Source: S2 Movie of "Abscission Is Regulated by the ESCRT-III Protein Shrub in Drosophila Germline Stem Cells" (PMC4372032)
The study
The authors use the Drosophila ovary to study abscission, the final cut that separates two daughter cells. A germline stem cell (GSC) divides to give another GSC and a cystoblast (CB), which stay linked for a while. The fusome, a germline organelle made of ER-derived vesicles, changes shape through the cell cycle and is used as a timer.

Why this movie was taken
It is one of the wild-type photoactivation tests. Dissected living ovaries were mounted in oil and filmed by confocal microscopy. Par-1-GFP labels the fusome; Tubulin-PA-GFP is a diffusible tubulin that becomes fluorescent where activated. Both are driven by nos-GAL4 in germ cells and appear green. The pair has an exclamation-point-shaped fusome (late G2 in the caption, mid-G2 in the text). A 2-photon laser activated the GSC cytoplasm between the first and second time points. Single panel, 10 frames; the caption says "Time frame: 10 sec", probably the frame interval. No clock, scale bar or cell labels are visible in the frames provided.

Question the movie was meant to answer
After activation in the GSC, how is the tubulin signal distributed between the GSC and the CB over time?

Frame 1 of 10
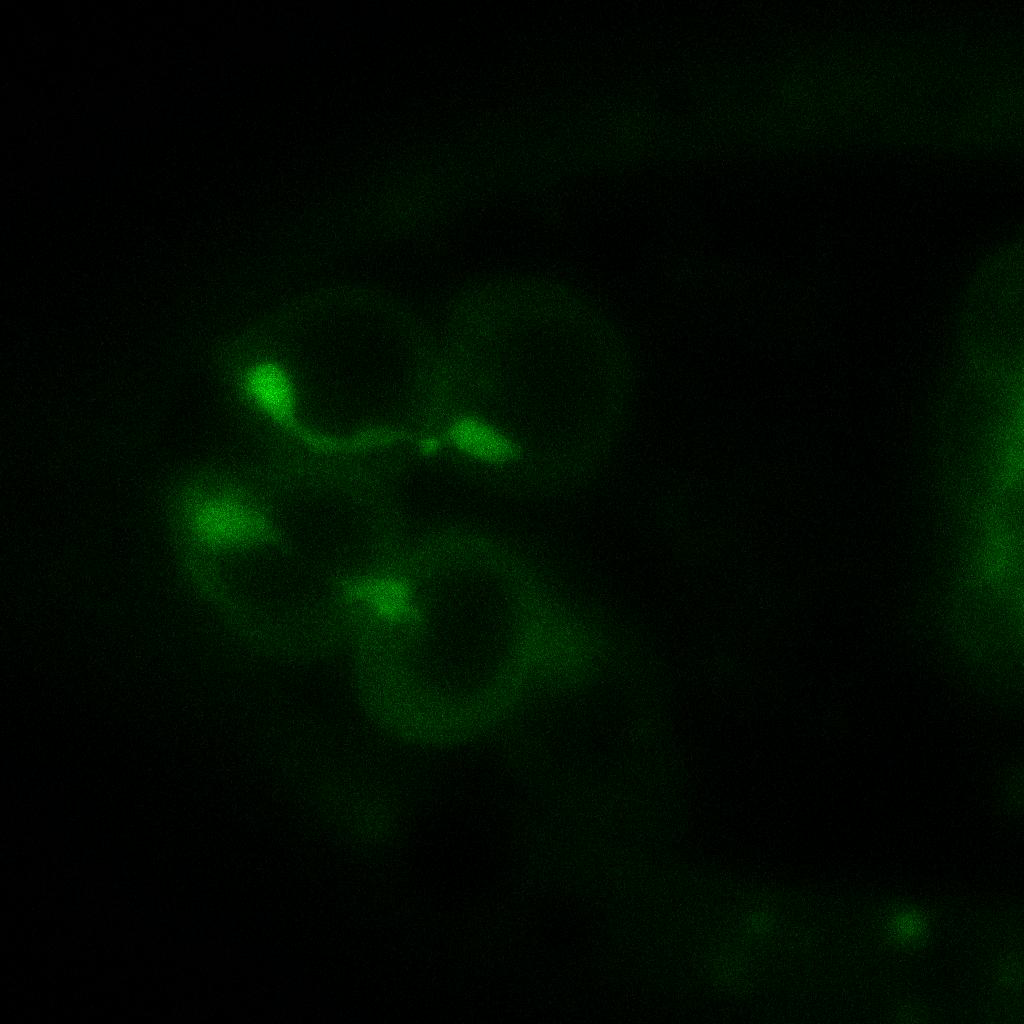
The germline stem cell (GSC) and its daughter cystoblast (CB) have finished mitosis but may still share cytoplasm, because in this lineage abscission is delayed well into the next cell cycle. The GSC normally sits against somatic cap cells at the germarium tip, which keep it a stem cell, while the CB lies one cell farther away and goes on to differentiate. The fusome spans the pair and is remodelled as the cycle proceeds.

In the upper pair, Par-1-GFP shows a bulky fusome body at the GSC's presumed niche-facing side, drawn into a thin thread that curves beneath the nucleus to the cell boundary. A small dot lies there, followed by a separate-looking mass in the CB. This fits the exclamation-point stage, with the fusome nearly divided. A thinned fusome does not prove the cytoplasm is cut, however, since a narrow channel could remain or the link could leave the focal plane.

Activated tubulin will test that: it should spread into the CB if the channel is open and stay in the GSC if it is sealed. For now both cells have similarly faint cytoplasm around dark nuclei, the pre-activation baseline. Neighbouring germ cells, with their own fusome masses, can serve as unactivated references.

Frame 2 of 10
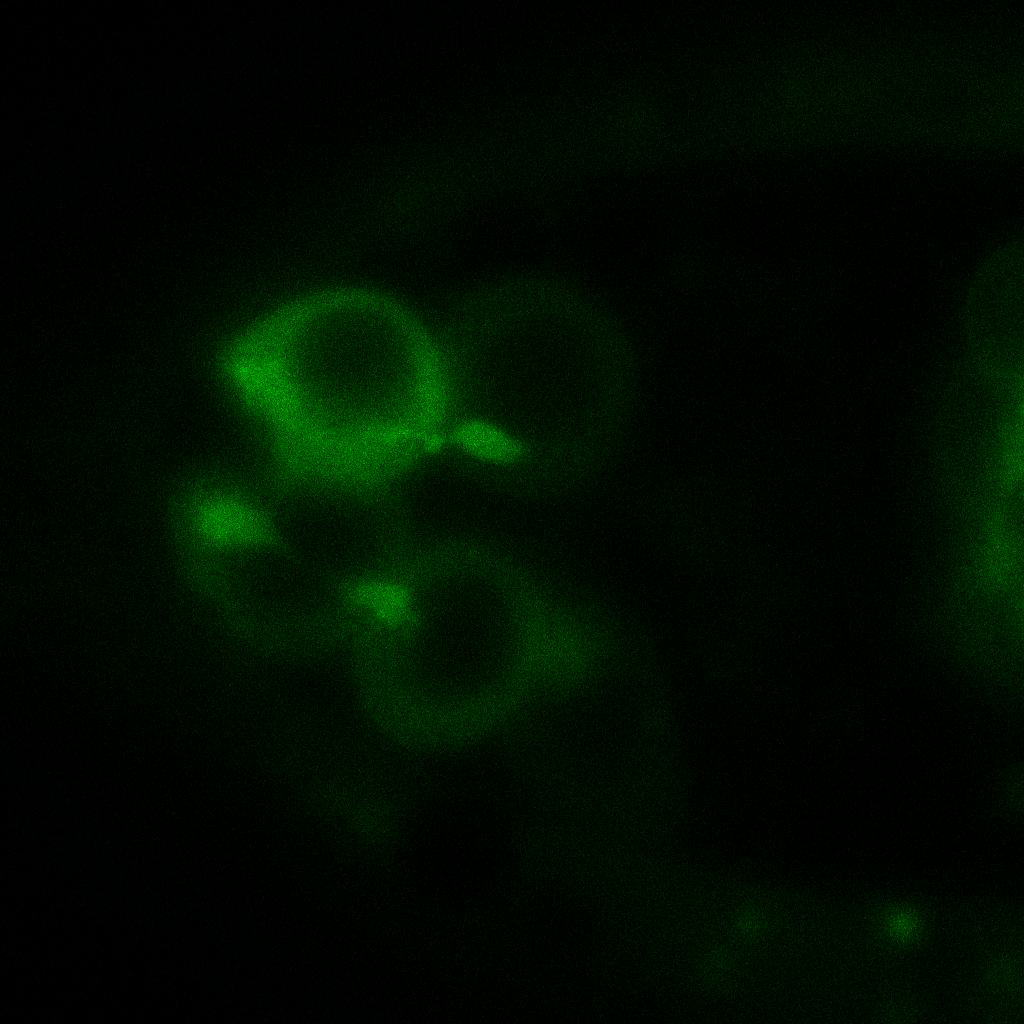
The GSC now holds a pool of fluorescent tubulin, and almost none has visibly reached the CB. Photoactivated Tubulin-PA-GFP fills the GSC cytoplasm around its nucleus, so tubulin is either moving freely within the cell or was activated throughout it. The nucleus stays much darker than the cytoplasm, as expected for an interphase cell with an intact envelope that excludes tubulin; its modest rise could be out-of-focus glow from the cytoplasm above and below.

The CB cytoplasm remains near its earlier faint level, with a steep drop at the shared boundary, where the small Par-1-GFP dot and the CB's fusome mass persist. This favours a closed or very restrictive connection, but one early time point cannot exclude slow leakage. The unactivated germ cells below show no comparable rise, so activation was largely confined to the GSC.

The GSC's fusome body is dimmer and less distinct than before, so the laser probably bleached its Par-1-GFP. The thread still shows as a brighter strip beneath the nucleus leading to the dot, although activated tubulin hides much of its length. The fusome has therefore lost contrast and perhaps fluorescence, with no sign of having disassembled.

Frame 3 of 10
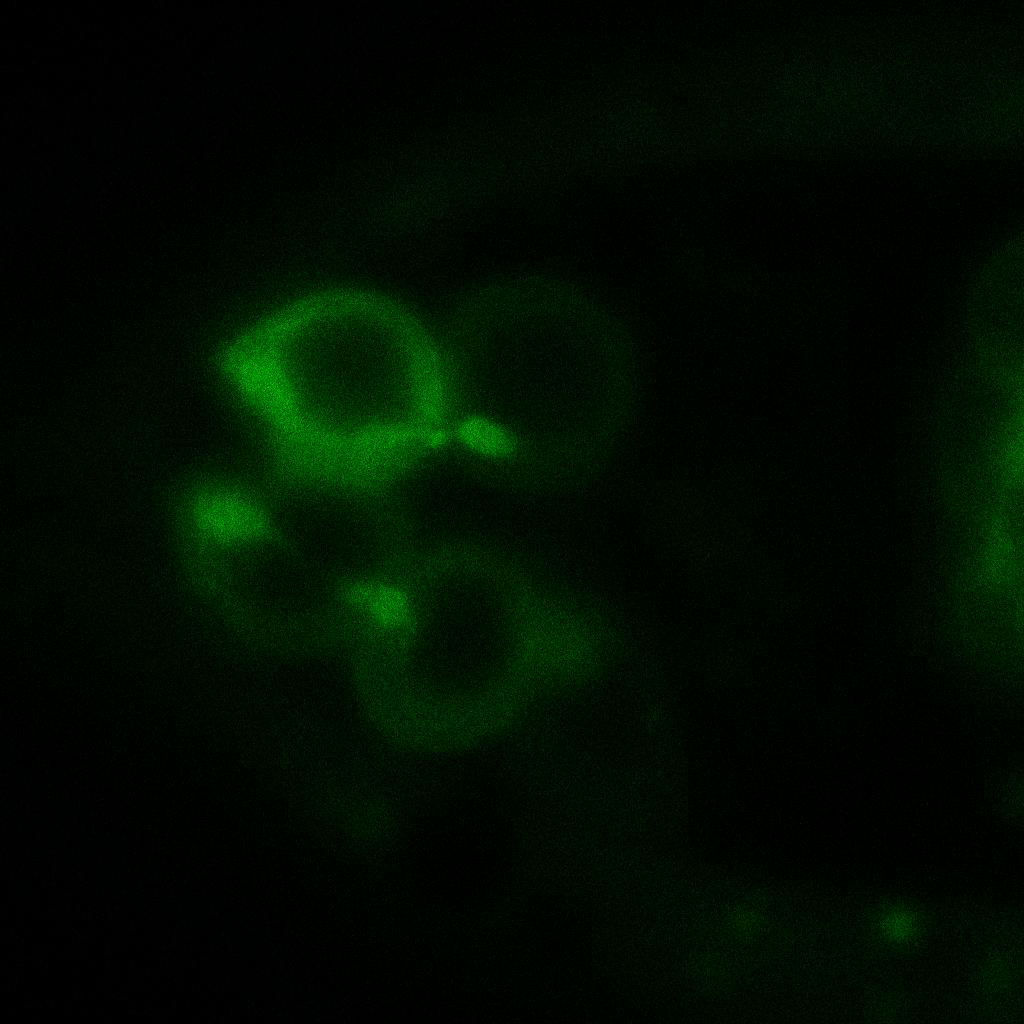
The GSC is keeping its activated tubulin: about one frame interval later (probably 10 s), its cytoplasm is still bright, while the CB shows no clear rise above its faint level. Free tubulin typically crosses a cell of this size within seconds, so tubulin should already have had time to reach the shared boundary. An open channel should then begin feeding the CB, yet the CB cytoplasm around its fusome mass is no brighter than in the last frame. This is compatible with a sealed or very restrictive link but adds little on its own. In a companion wild-type pair from the same study whose link was open, the CB rose only slightly in the first interval, because the narrow bridge rather than diffusion inside the cell sets the pace.

Within the GSC, the thinner cytoplasm on the far side of the nucleus is a little brighter than before. Continued mixing could do this, but the nucleus has also shifted slightly within the section, so the cause is unclear. The Par-1-GFP dot and the CB's fusome mass still appear separated by a dark gap. The mass looks slightly shorter, more likely from a small focal shift than from fusome remodelling.

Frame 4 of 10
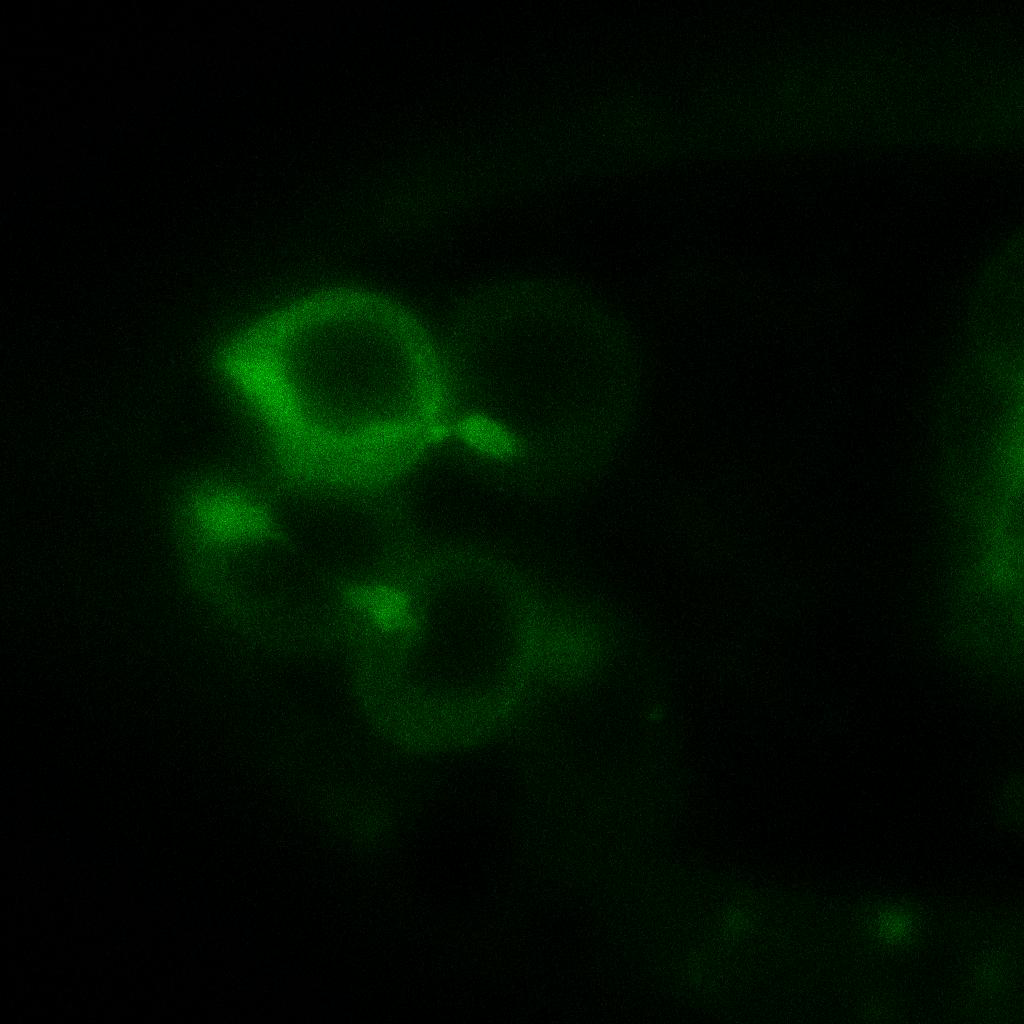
The GSC and CB still behave as separate cytoplasmic compartments: the GSC keeps its activated tubulin, with no clear loss, and the CB stays near its faint level. Exchange through an open channel should bring the two cells closer in brightness with each interval, but the steep drop at their boundary persists about two intervals (probably 20 s) after the first post-activation frame. Slow leakage now looks less likely, though a small amount could hide in the noise. Incorporation into microtubules could also hold back some tubulin; the GSC cytoplasm is smooth with no resolved filaments, so a sizeable free pool probably remains available to cross.

The GSC's fusome body is standing out more from the cytoplasm again, about a tenth brighter than in the first post-activation frame. Unbleached Par-1-GFP returning to it from the cytoplasm would do this, although tubulin gathering there or a focal shift could too.

The CB's fusome mass is unchanged in length. Its tip points toward the Par-1-GFP dot across a dim gap, so the fusome's alignment across the boundary can persist while tubulin exchange is blocked or very slow.

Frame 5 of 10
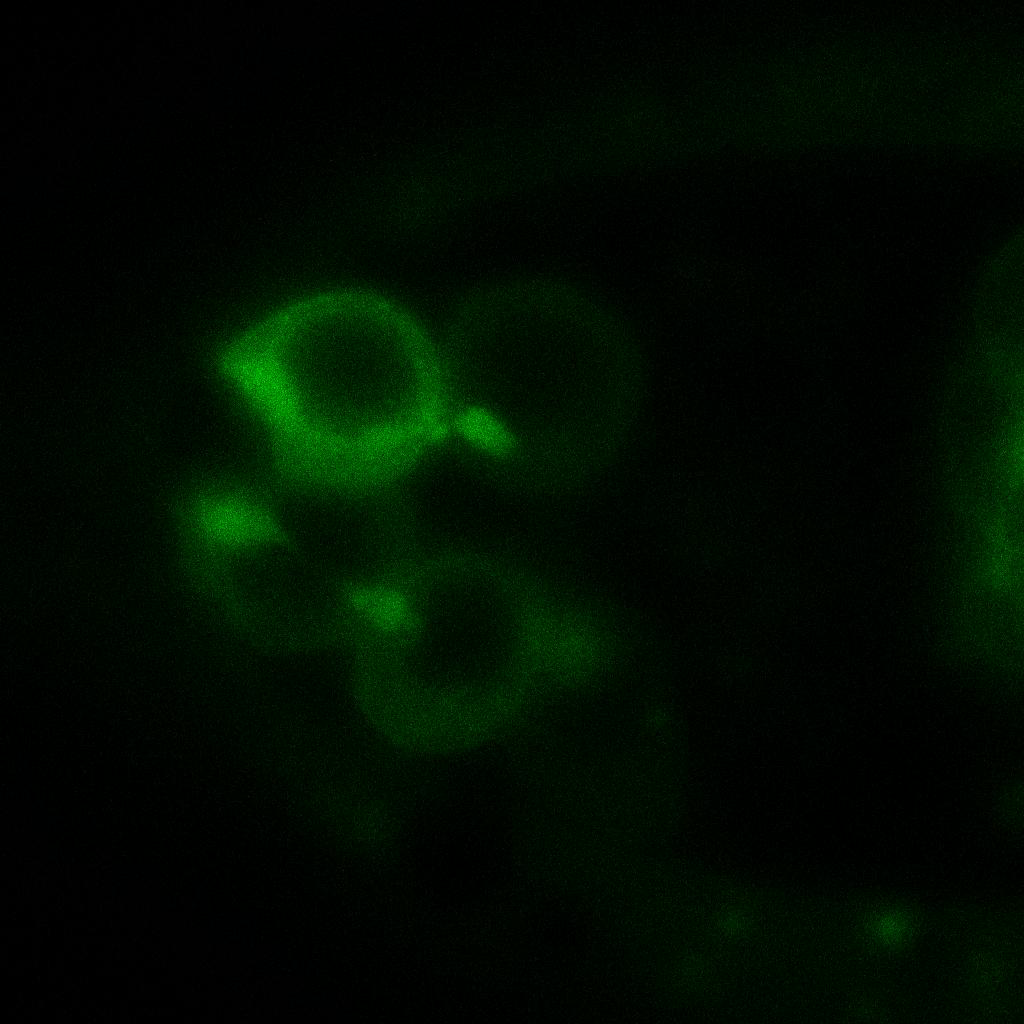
The GSC and CB remain separate compartments for tubulin about three intervals (probably 30 s) after the first post-activation frame. The GSC cytoplasm stays bright right up to the shared boundary, while the CB is still a faint rim around its dark nucleus, with no new brightening where its fusome mass meets the boundary. This persistence adds to the case for a sealed link, though a trickle below the noise remains possible.

The GSC is still brightest at its niche-facing end, where the fusome body sits, and that spot is now about 14% brighter than in the first post-activation frame while the rest of the GSC cytoplasm is level. A pool draining toward the CB would fade there, so this is not export. Par-1-GFP rebinding to the bleached fusome is a likely cause; tubulin held locally or a focal shift could also contribute, because both markers fluoresce alike.

The Par-1-GFP dot now blends more into the GSC cytoplasm, and the CB's fusome mass is slightly reshaped. Neighbouring cells' fusomes also shift or soften, so a small focal change is likelier than remodelling.

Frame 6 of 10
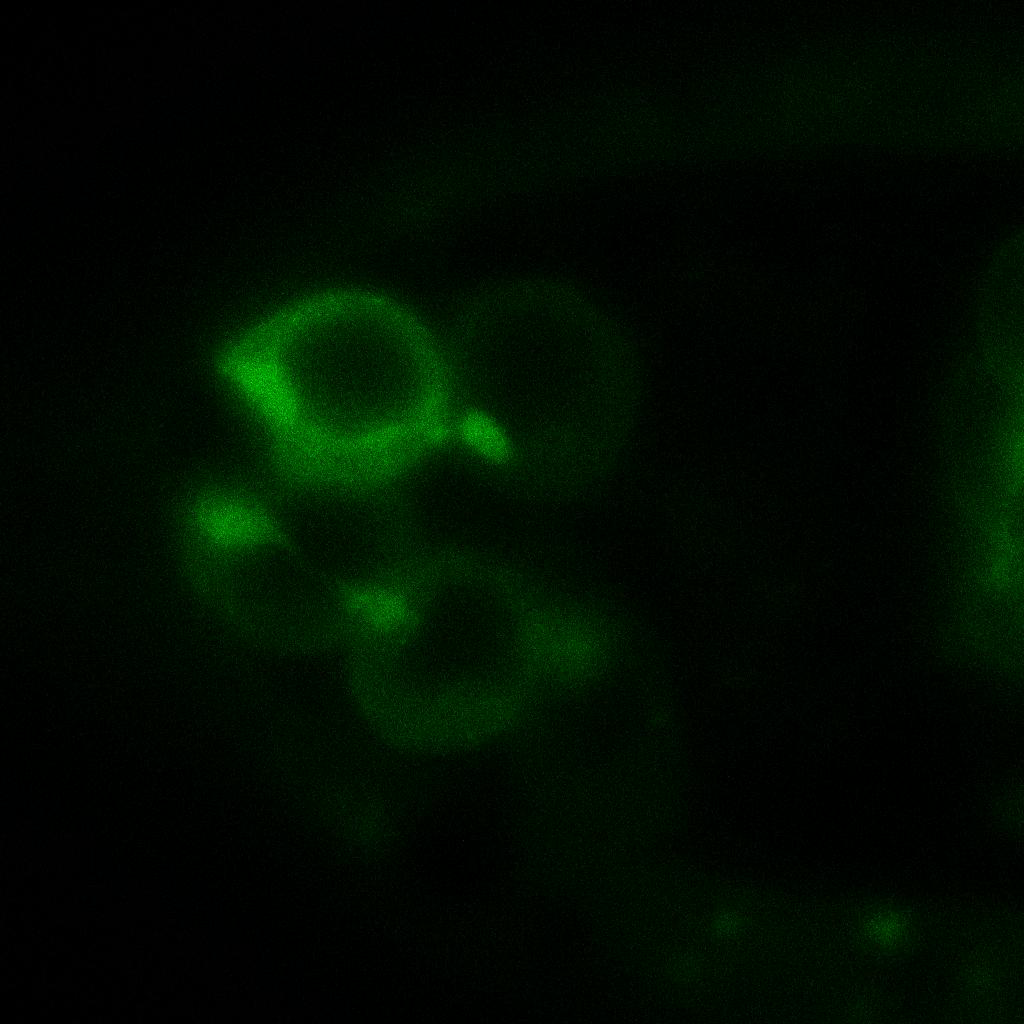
The GSC still holds its tubulin about four intervals (probably 40 s) after the first post-activation frame, and the CB has gained none that can be seen. Parts of the GSC cytoplasm look marginally dimmer, but so do unactivated neighbours, and the CB does not brighten in return, so mild bleaching or a focal shift explains this better than tubulin crossing over. With each interval, an open channel wide enough for ordinary diffusion becomes harder to reconcile with the sharp drop at the boundary.

The CB's fusome mass now lies at a slightly steeper angle to the boundary but keeps its size, and the gap between it and the Par-1-GFP dot on the GSC side remains. That fits a fusome already divided; the tilt is within the focal and positional variation seen earlier, so it is not evidence of separation happening now.

In the unactivated germ cells below, a fusome body tapers toward a second mass in the adjoining cell, probably another linked pair, whose cytoplasmic continuity is not tested here.

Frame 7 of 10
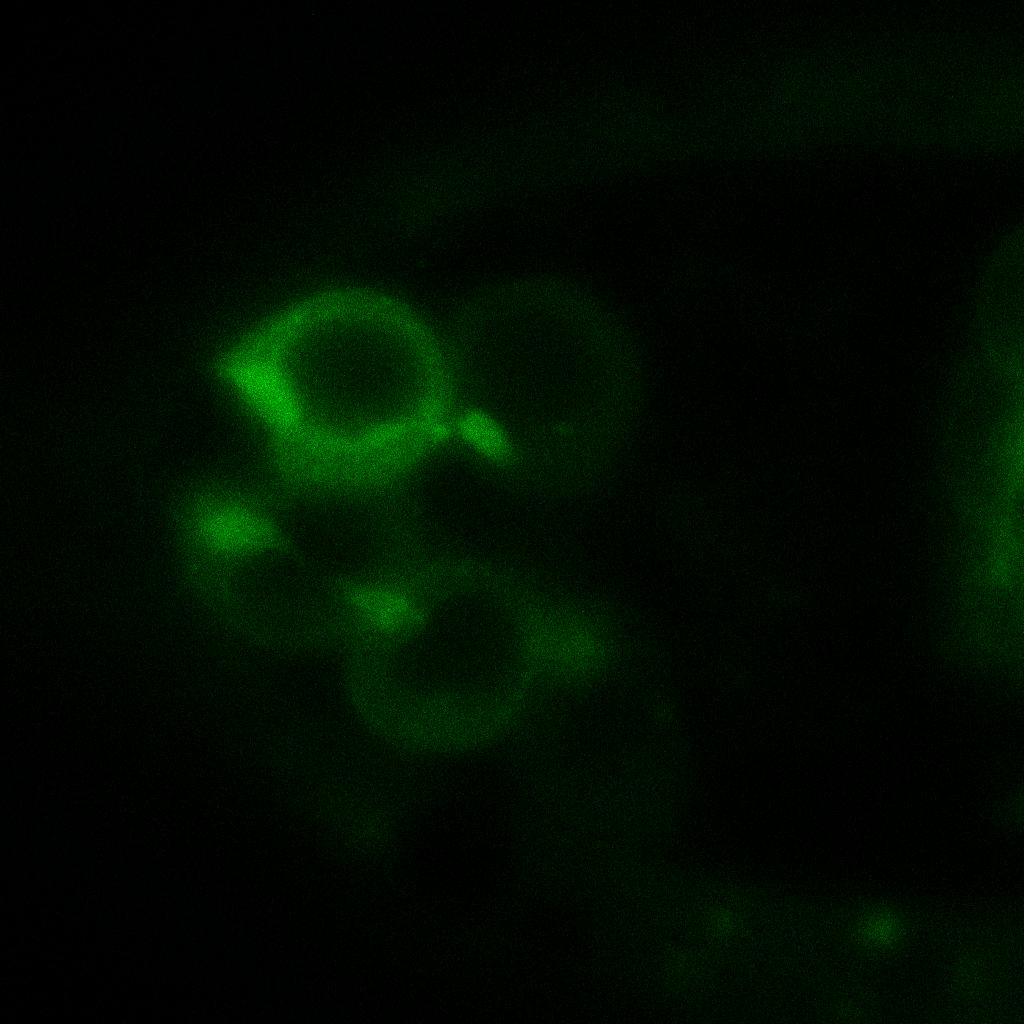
The GSC continues to retain its tubulin about five intervals (probably 50 s) after the first post-activation frame, and the CB cytoplasm is still a faint rim. The two cells show no sign of converging, which again favours a sealed link over a slow one, although leakage below the noise can't be ruled out.

A small, faint speck now appears in the CB, away from the boundary, well above the grain of the surrounding cytoplasm. Free tubulin entering from the GSC should spread as a haze through the CB, so this is more likely a Par-1-GFP particle or bit of fusome that has moved into focus. In other live imaging, Par-1-labelled vesicles travel through GSCs and CBs and join the fusome [PMC8489027], but no such joining is seen here.

The GSC's fusome thread remains a brighter strip beneath the nucleus leading to the Par-1-GFP dot, so it has stayed in place under the activated tubulin. The fusome body at the niche-facing end is now about 20% brighter than in the first post-activation frame, in keeping with Par-1-GFP returning to it. The dot is crisper and the gap to the CB's mass remains, with slight reshaping again within focal variation.

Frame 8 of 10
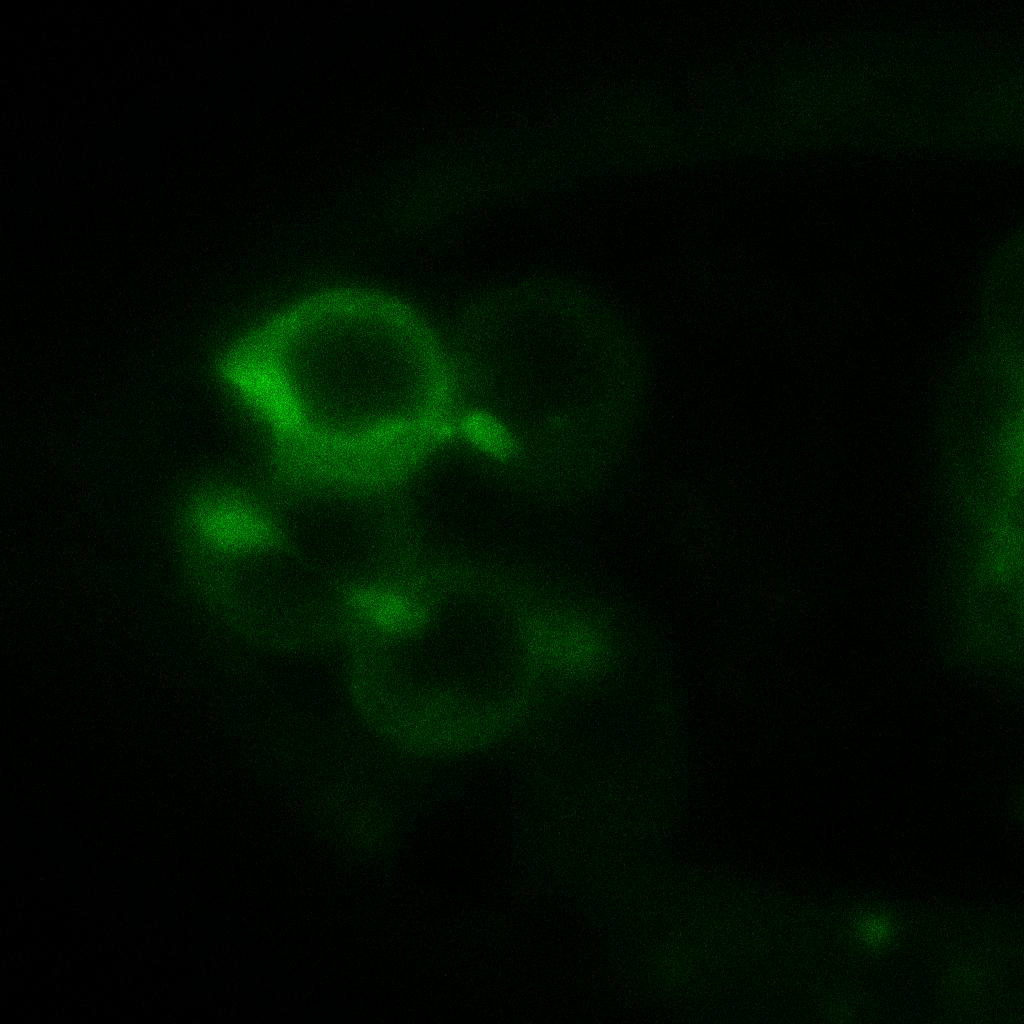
The GSC and CB cytoplasm as a whole still do not share tubulin visibly about six intervals (probably 60 s) after the first post-activation frame: most of the CB remains the same faint rim. In a companion wild-type pair from the same study, which also has an exclamation-point fusome, the CB had brightened by roughly a third over the same time as tubulin passed through an open link. A comparable opening would therefore have shown here.

A slight haze now lies along the CB-facing side of the GSC, beside the fusome link rather than at it. The GSC's bright edge has also moved a little toward the CB, while the rest of the CB is no brighter, so this is probably GSC cytoplasm tilting or bulging into the focal plane; a local leak is less likely, since free tubulin would soon even out around the CB.

The speck in the CB is nearly as distinct as before, displaced slightly toward the GSC. It is therefore probably a moving Par-1-GFP particle, and its failure to spread argues against incoming free tubulin.

The Par-1-GFP dot and the CB's fusome mass now look slightly closer, with a dim gap still between them. Neighbouring fusomes also soften or shift a little, so focus explains this better than the fusome rejoining.

